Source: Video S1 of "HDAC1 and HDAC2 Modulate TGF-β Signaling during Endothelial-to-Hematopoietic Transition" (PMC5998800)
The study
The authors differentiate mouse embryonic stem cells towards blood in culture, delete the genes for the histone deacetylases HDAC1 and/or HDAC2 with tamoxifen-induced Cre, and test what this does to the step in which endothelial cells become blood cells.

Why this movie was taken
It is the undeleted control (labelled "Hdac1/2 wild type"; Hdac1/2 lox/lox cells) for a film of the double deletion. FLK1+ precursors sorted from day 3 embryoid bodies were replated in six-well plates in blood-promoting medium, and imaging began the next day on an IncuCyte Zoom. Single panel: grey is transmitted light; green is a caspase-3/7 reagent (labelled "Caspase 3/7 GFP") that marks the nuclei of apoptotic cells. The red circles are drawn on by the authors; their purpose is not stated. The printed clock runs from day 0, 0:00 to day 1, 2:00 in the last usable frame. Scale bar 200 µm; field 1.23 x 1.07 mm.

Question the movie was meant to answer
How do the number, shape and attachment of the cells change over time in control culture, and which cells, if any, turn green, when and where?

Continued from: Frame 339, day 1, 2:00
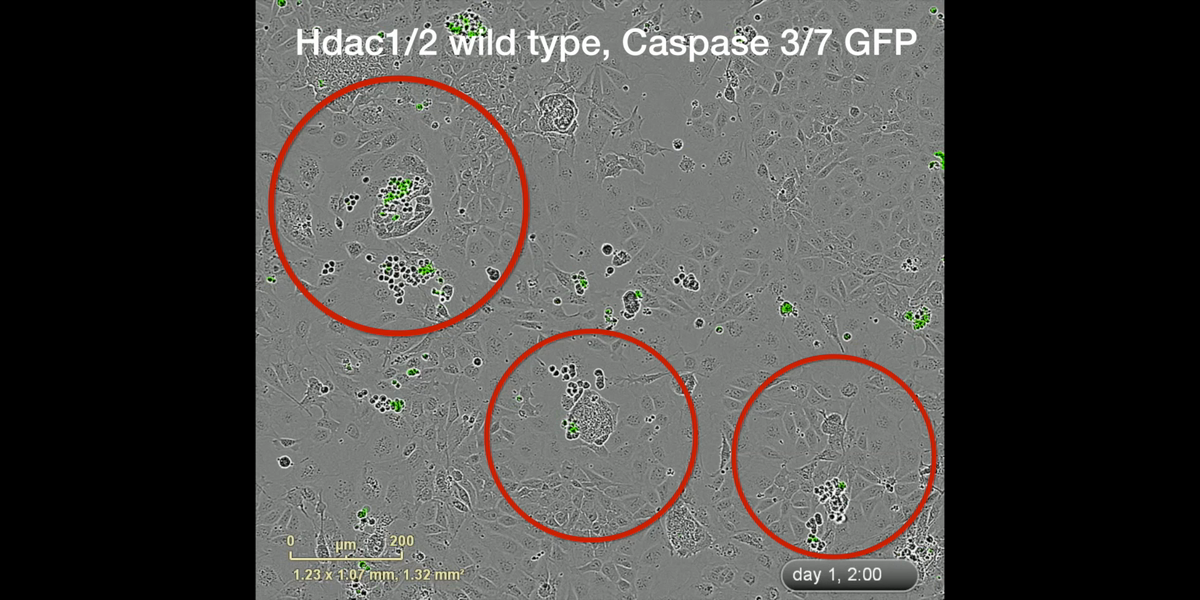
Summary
FLK1+ precursors give rise to endothelium, and in other work RUNX1 induces GFI1/GFI1B, which recruit the CoREST complex (LSD1, HDAC1/2) to silence the endothelial programme so that haemogenic cells round up as blood cells (PMC4993433). Here HDAC1/2 are intact, and small round cells appear locally within an adherent culture. At 0:00 flat cells form scattered islands over about half the dish, and one upper-left group of about twenty cells is already mostly round. It reaches 40-45 by 6:00, including a cluster of about eight that leaves the circle. The cells in the circle jump from just under 40 to nearly 60 between 10:00 and 12:00, reach 65-70 by 16:00 and 85-90 by day 1, 2:00, with division probably contributing much of the gain: profiles get smaller, and isolated cells become pairs and fours. The cells scatter, regroup and finally split into two groups. The lower-right site has plump cells by 16:00 and separate spheres by 18:00. The lower-middle colony first rounds at 17:13, partly reverses by 20:00 and has distinct round cells on day 1. Meanwhile flat cells spread and probably multiply into a nearly continuous layer, so blood-like emergence spares most of them. Caspase-positive cells become more common, mainly late and in clusters.

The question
Partly answered. Round, refractile cells increase about fourfold in the upper-left group and appear later at two other sites. They attach loosely and relocate, but many stay beside flat cells rather than dispersing (0:00, 6:00, 16:00, 20:00; day 1, 2:00). Caspase-positive area stays low until 8:00, rises from 10:00 and by day 1, 2:00 is about eightfold the 10:00 value, with its largest steps after 20:00. It marks small knots in round groups, clumps elsewhere (including a half-positive cluster at the upper edge of the field) and occasional adherent cells, while many round cells and nearly all the flat layer stay negative. In the deletion film, measured the same way, positive area per mm² starts similar and is about twice as high at day 1, 2:00, so death is present in the control but lower; this is one field each. Blood identity is unproven without markers, two-hour gaps prevent secure lineage tracing, and floating cells or cells under the printed labels may be missed.

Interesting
1. Round cells keep hold of one another after losing substrate grip: a cluster of about eight travels intact (6:00-8:00), and about 40 form a raft by day 1, 2:00. Residual cadherin contacts or incomplete separation after division could explain this. Movement together is fairly certain, the cause is not. Test with cadherin staining or blocking antibody.

2. Dying and apparently intact cells share clusters (16:00 to day 1, 2:00), and the two longest-lived caspase spots begin on adherent patches; the upper one travels with its patch into the round group (10:00-16:00). Survival may depend on cell state or contact with flat cells, or flat cells may hold or engulf dead bodies, although retained dye in dead cells could exaggerate the late rise. The mixture is clear, the cause a guess. Test with a RUNX1 or CD41 reporter, caspase inhibition, an engulfment marker and replating of released cells on or off endothelium.

3. Sites start hours apart, and one single cell probably becomes four by 10:00, shortly before a burst of division in the main group. Each group could be a small clone with its own timing. Confidence is low to moderate. Test with multicolour clonal labelling and imaging every few minutes.

